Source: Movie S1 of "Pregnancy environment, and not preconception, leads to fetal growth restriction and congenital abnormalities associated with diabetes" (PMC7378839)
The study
The authors make female CD1 mice diabetic with a single high dose of streptozotocin. They produce embryos by in vitro fertilization with oocytes from diabetic or non-diabetic donors, freeze them at the 2-cell stage, and transfer them to the oviducts of diabetic or non-diabetic surrogate mothers. This is meant to separate effects of diabetes before conception from effects during pregnancy. Fetuses are collected by caesarean section on day 18.5 of pregnancy, weighed, measured and inspected for gross defects.

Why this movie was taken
It documents the condition of one fetus that the legend describes as having multiple congenital defects. It is a single colour view of the outside of the whole fetus on a dark background, with no fluorescent marker or stain. The white patches appear to be reflections of the lamp on the wet surface. The legend does not say which donor and surrogate combination the fetus came from, which defects it has, the frame interval or the scale. No label or clock is visible in the frames supplied.

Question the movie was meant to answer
Does this fetus show any visible sign of being alive when filmed, and if so, where on the body?

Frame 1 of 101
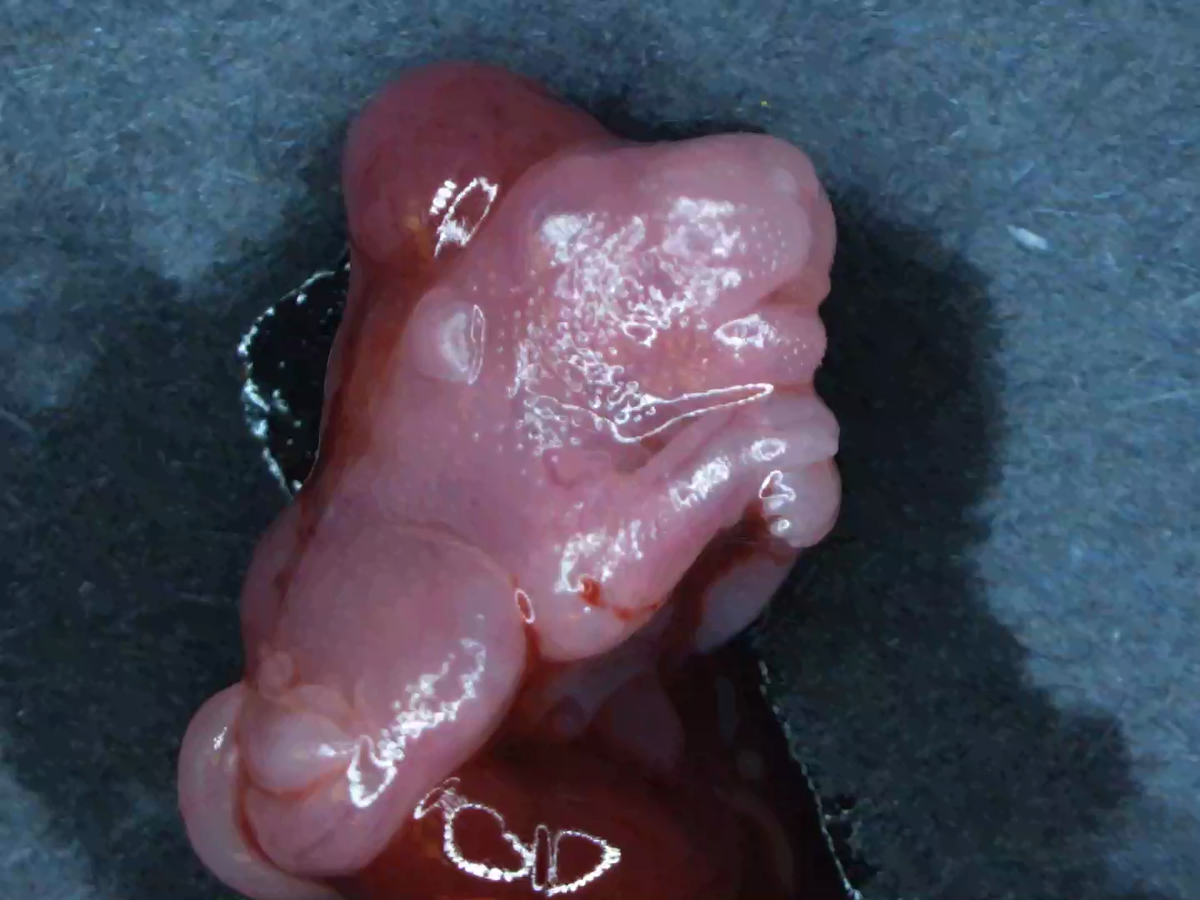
This is a whole mouse fetus delivered by caesarean about a day before normal birth. At this stage the heart has been driving blood through the umbilical vessels and placenta, and after delivery the fetus must begin breathing. Normally the neural tube closes around day 9 and the gut returns inside a sealed belly wall by about day 16.5, so brain, heart and viscera are hidden. In other work, maternal diabetes raises the risk of closure defects; the study asks whether exposure before or after conception matters.

This fetus has recognisable limbs, a small ear flap and a snout, but a dark red mass bulges from the crown where skull and scalp should be smooth, probably exposed brain (exencephaly). Below the forelimb, a large dark red mass with paler lobes lies in a pool of blood-stained fluid; it probably includes liver and other viscera outside an open ventral wall, though placenta or cord could contribute.

The pink skin shows that blood still fills the tissue, which does not prove circulation. Life would show as gasping, limb reflexes or a heartbeat, and one still cannot show these. The shadowed pale lobes beneath the forelimb deserve watching, since an uncovered heart would beat in plain sight; their identity remains uncertain.

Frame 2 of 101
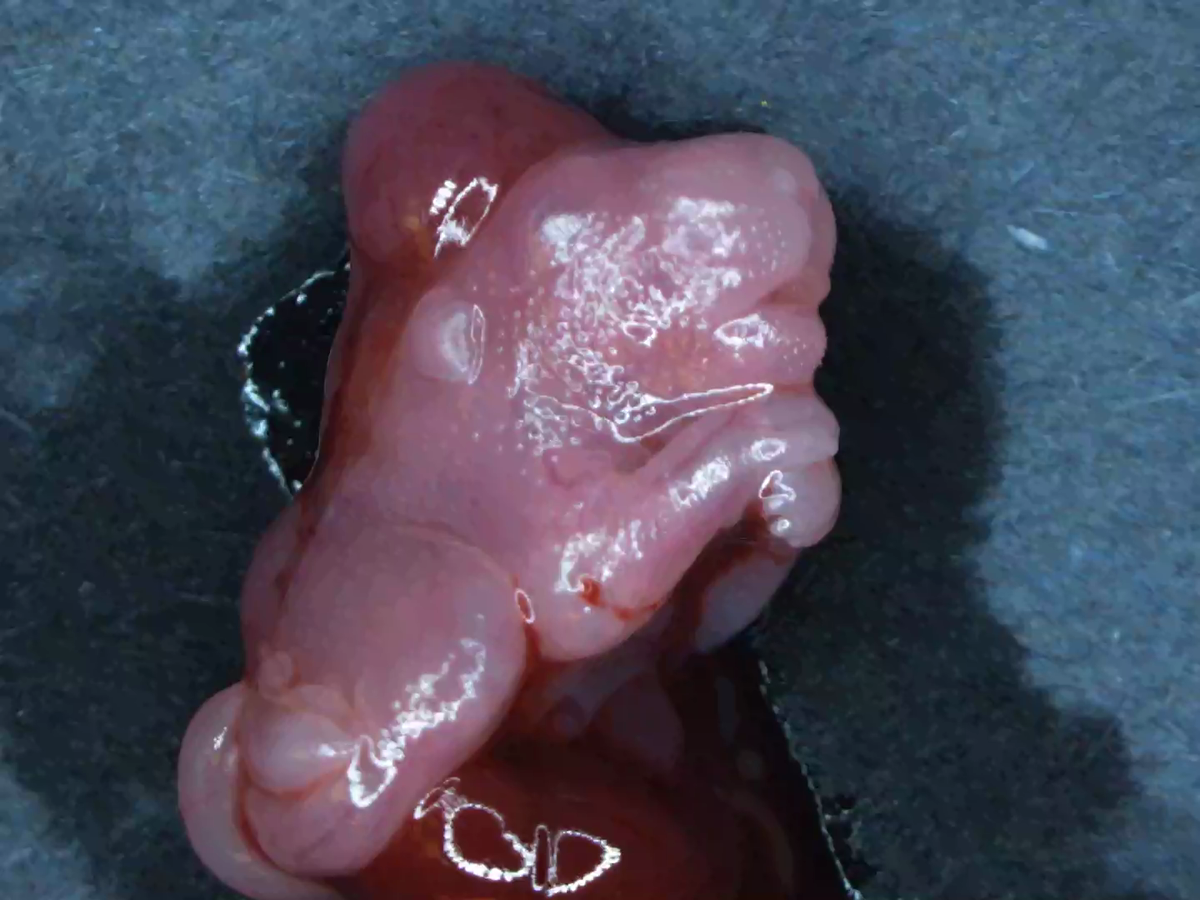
The fetus makes no detectable movement over this single interval: the jaw stays closed against the forelimb, the paw and digits hold their posture, and the flank neither lifts nor draws in, so there is no gasp or limb reflex here. The pale lobe in the shadow beneath the forelimb keeps its outline too, apart from faint shading differences no larger than compression noise.

This stillness does not argue for death. Near-term mouse hearts in other work beat a few times per second when warm and much more slowly as the body cools after delivery. Gasps in an oxygen-starved newborn can also be many seconds apart. The frame interval is not given, and if it is a small fraction of a second, two neighbouring frames would catch only part of one heartbeat. A living heart would have to show itself as a repeated shortening and refilling of the same lobe, which needs more frames.

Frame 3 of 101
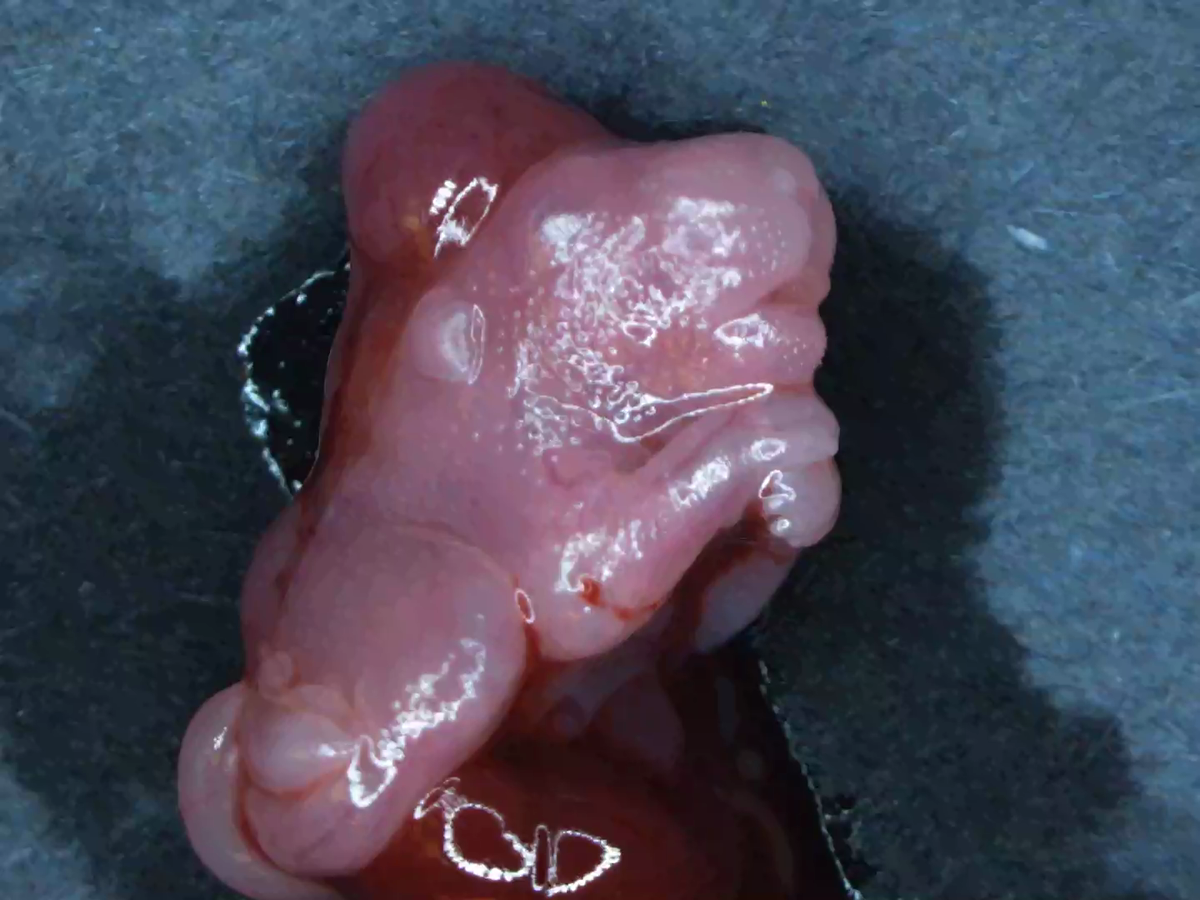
The fetus is again still: jaw, forelimb, digits and flank hold their positions, so no gasp, breathing effort or limb reflex occurs in this interval. The pale lobe in the shadow beneath the forelimb keeps its width and its rounded free edge, with differences along that edge no larger than compression flicker, so there is no contraction or refilling to report.

Three matching frames are still too short a sample to separate a stopped heart from one resting between beats. A beating ventricle spends part of each cycle relaxed and filling, and that pause probably lengthens as an exposed fetus cools and runs short of oxygen. The blood on the elbow and under the paw also stays put, so these frames show no active bleeding, although a small clot or smear would stay put whether or not the heart was pumping.

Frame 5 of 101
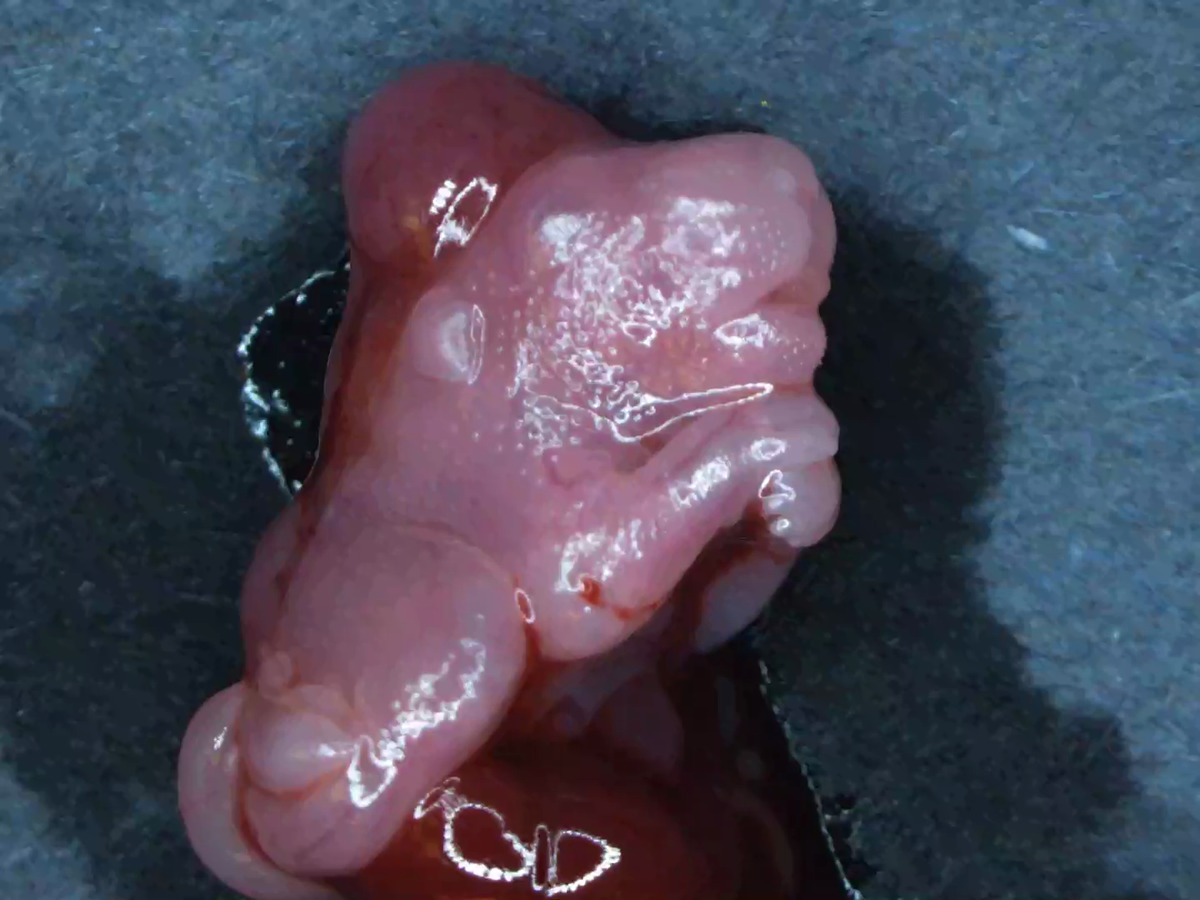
The fetus remains still through these two further intervals. Neither the jaw and forelimb nor the flank moves, and the wet skin over the face and flank keeps the same pattern of highlights. Even a slight twitch or shallow breathing effort would probably tilt that skin and shift the highlights, so skeletal muscle shows no visible activity here.

The pale lobe beneath the forelimb keeps its overall size. The faint differences in shading along its free edge, and in the small bead beside it, are too close to compression flicker to count as contraction or filling. If the lobe is a ventricle, it is either stopped or in a pause between beats, and five frames of unknown spacing cannot separate these. The absence of gasping does not settle the matter either: heart muscle generates its own rhythm through pacemaker cells, so a heart can keep beating after brainstem-driven breathing and limb reflexes have failed.

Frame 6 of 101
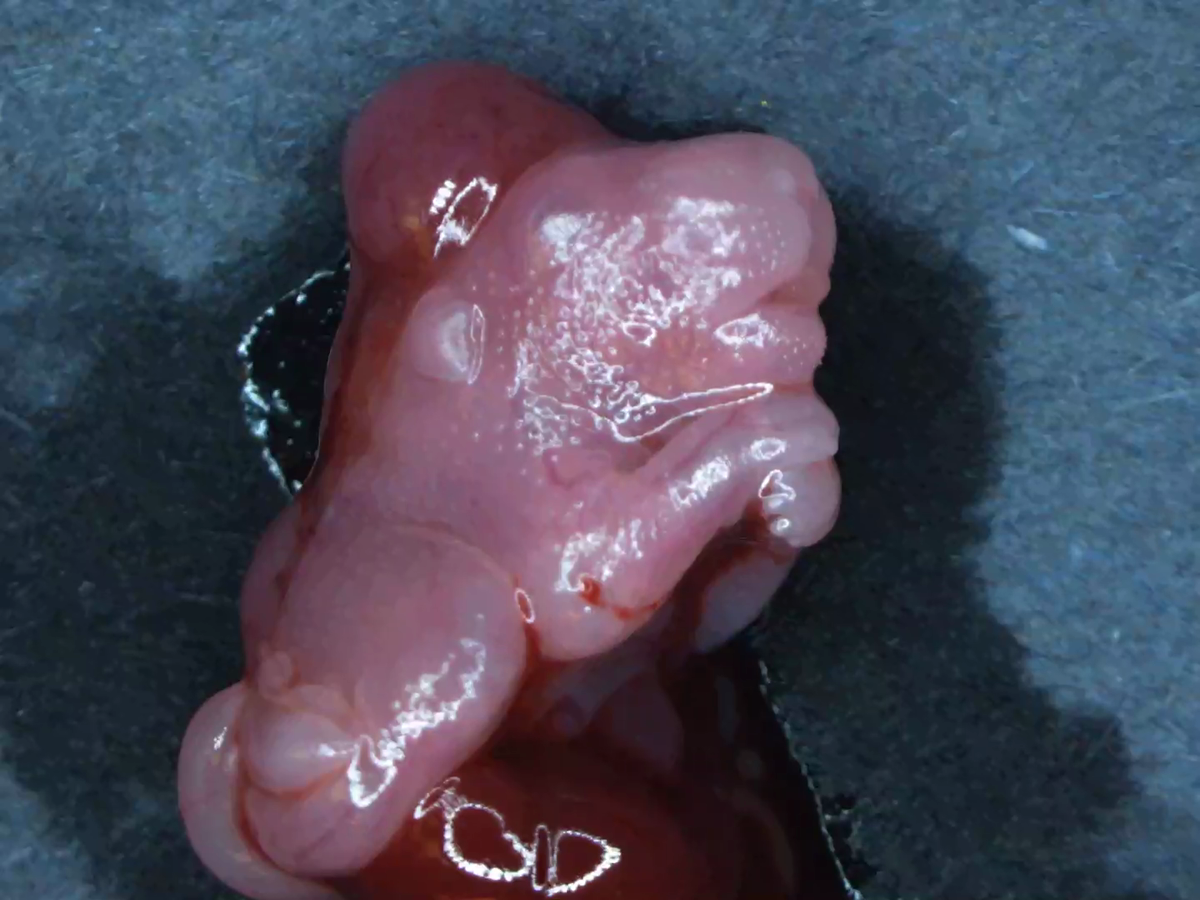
The fetus shows no movement over this interval. The jaw, snout, forelimb and digits keep their positions, and the fine pattern of highlights on the wet face is unchanged, so neither the facial and jaw muscles nor the limb muscles have visibly contracted, and there is no gasp.

The pale lobe beneath the forelimb keeps its rounded free edge and its width. Its lower border, where it meets the dark red tissue, is drawn slightly differently, but the bead beside it and the rest of the outline stay put. A contracting ventricle would probably shorten and pull in its free wall, not just alter the shading along one border, so I would not call this a beat. The lobe remains a candidate heart only by position and exposure. A sign of life would still have to come from a shape change that returns and repeats.

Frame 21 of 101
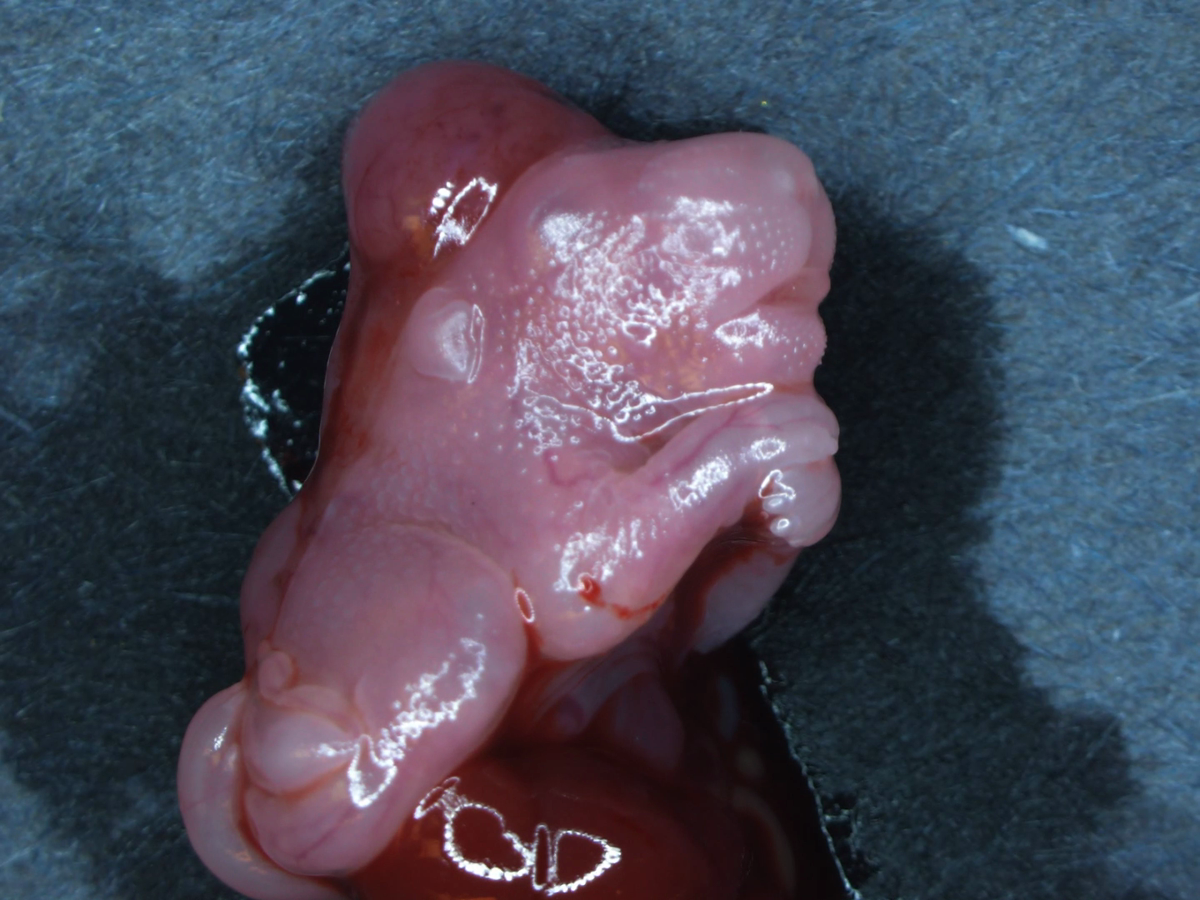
The exposed organ beneath the forelimb is at rest throughout this interval. The image sharpens within the first few frames, and from then on the lobe's free edge stays within about one pixel and no part of its wet surface flashes or tilts. The jaw, digits, forelimb and flank also hold their positions, and the pool of blood keeps its margin, so there is no gasp, limb reflex or brisk bleeding.

The exposed anatomy is clearer now. A pale band with fine dark lines, probably membrane or torn body wall, arches over the lobe. The bead beside it is a rounded, dark-rimmed body with a paler centre. If these are a ventricle and an atrium, neither is visibly filling or emptying; the bead's fuller look compared with the opening frames comes from the added image detail.

A strong beat would have shown in these sharper frames, so this is better read as a real pause than as movement lost to smoothing, although a very weak contraction could still be missed. With no frame interval, I cannot say whether the pause lasts a fraction of a second or many seconds. Pauses can occur in a cooling, oxygen-poor heart whose pacemaker has slowed, and so can complete arrest. Nothing here shows that the fetus is alive, and nothing shows that it is dead.

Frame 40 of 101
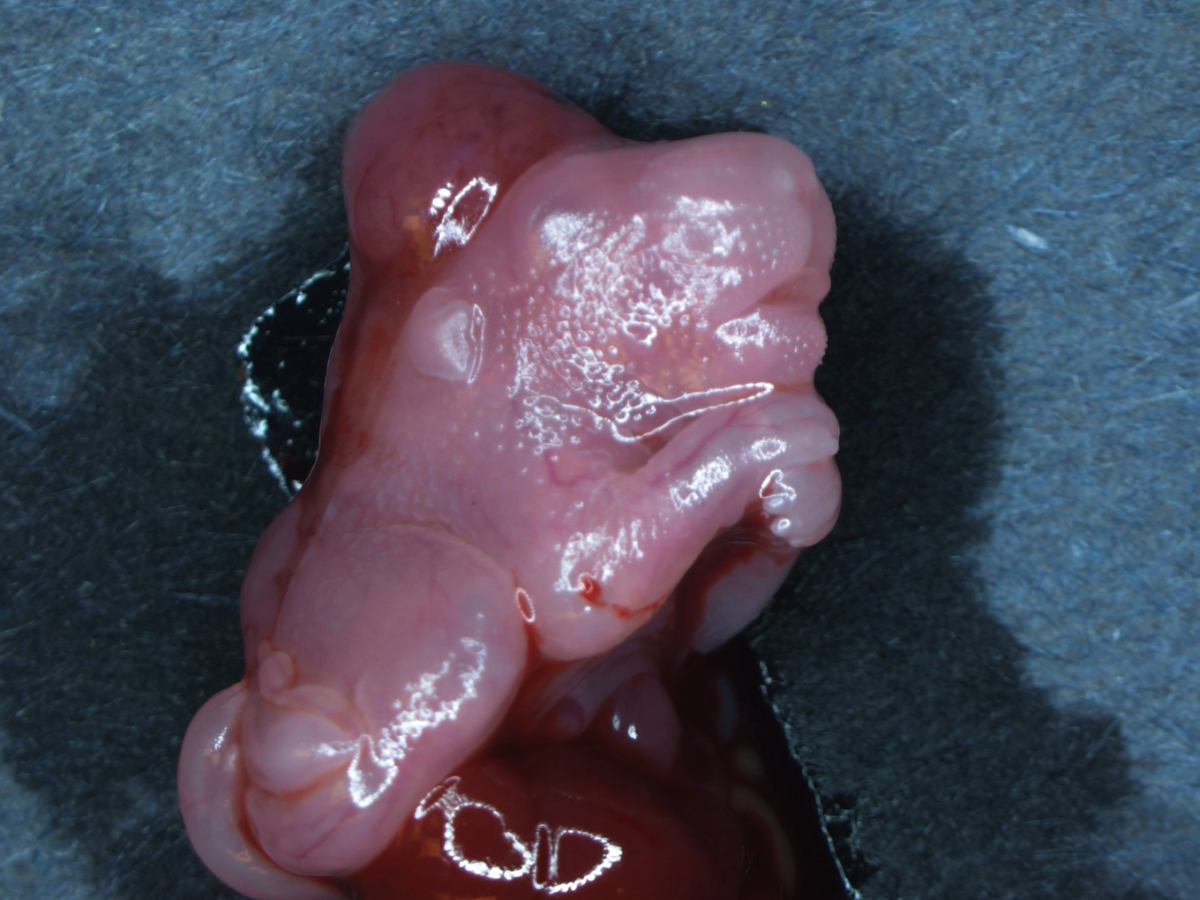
The exposed lobe beneath the forelimb has started to move on its own, most likely a heart ventricle beating in the open. It stays at rest until frame 26. At frame 27 its surface abruptly catches the lamp, and within two frames its lower free edge pulls in by roughly a tenth of the lobe's width. The edge then creeps back out over about five frames as the glints shrink and vanish. A second beat begins at frames 36–37, about ten frames after the first, and frame 40 catches it relaxing, with the glints reduced to a small separate pair.

Fast shortening followed by slow lengthening is what muscle contraction and relaxation should look like, so the glint phase is probably systole. The dark red mass below, probably liver, shifts slightly toward the lobe at each beat, and the hindlimb and face rock by a fraction of a pixel, as passive tissue pulled by the beat would. A nudge to the whole body would move everything together and would not reshape the lobe.

The bead beside the lobe keeps its tone and pale centre, so it gives no evidence of an atrium filling.

So the fetus shows cardiac life here, but no gasp or limb reflex, and a beat does not prove useful circulation. The heart's exposure suggests that the wall defect reaches the chest.

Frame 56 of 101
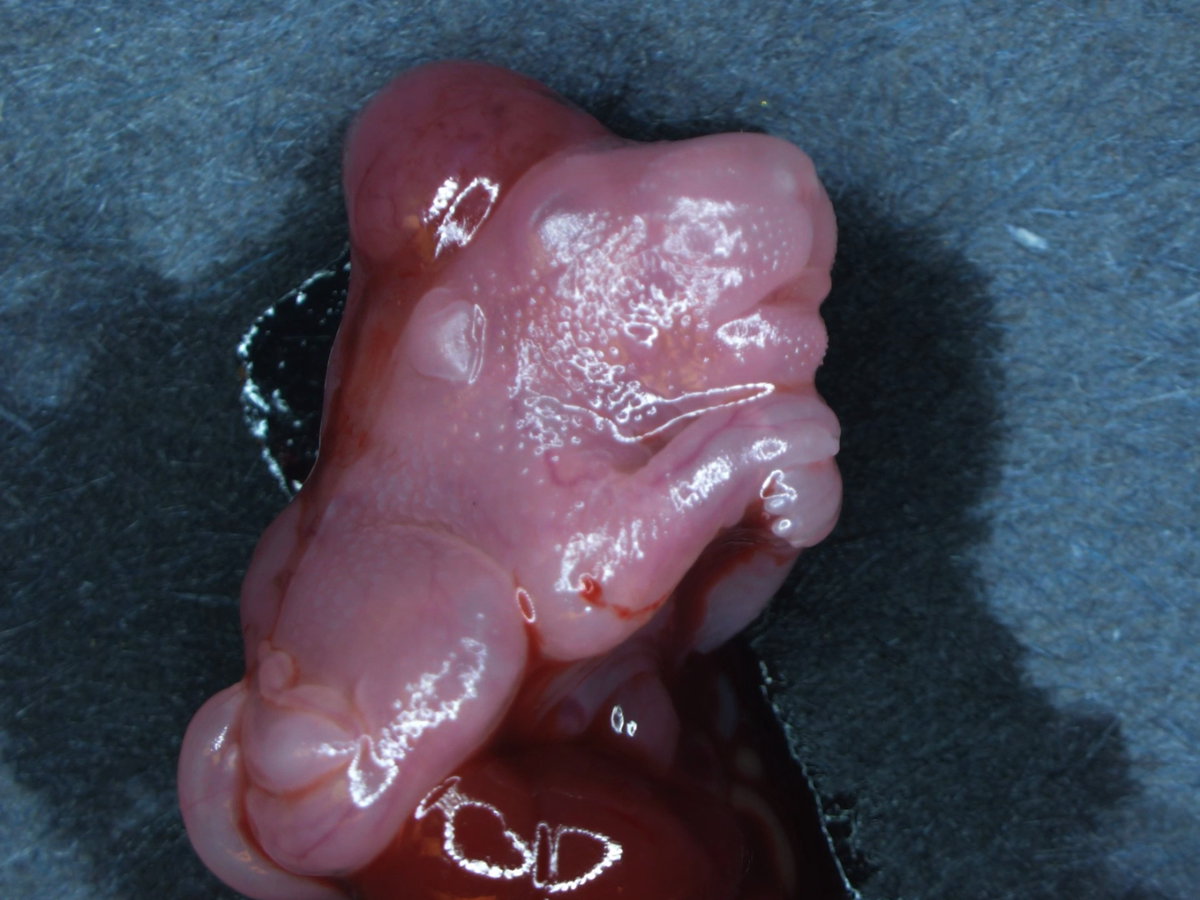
The exposed heart is still beating, and its rhythm is quickening. New beats begin at frames 43, 49 and 54, so the interval has fallen from the ten frames between the first two beats to six, six and then five. Each beat follows the same sequence: the glints jump to full size in one or two frames as the lobe's free edge pulls in, then separate and shrink as the edge moves back out over the next few frames. This meets the test set earlier, a shape change that returns and repeats, and fits pacemaker-driven heart muscle far better than drainage of fluid or a knock.

The beats reach a similar contracted shape each time, but with less time between them the lobe no longer relaxes as far out as it did in the opening pause. The next contraction probably begins before filling is complete.

The dark red mass below is tugged slightly toward the heart with each beat, while the face and forelimb rock by only a fraction of a pixel. This is passive movement; there is still no gasp or limb reflex.

The shortening interval could reflect a pacemaker recovering its rate after a long pause, or a burst of firing in a failing heart. Without the frame interval I cannot give a rate. The stillness of the opening frames was a pause before this rhythm, not beats hidden by poor image quality.

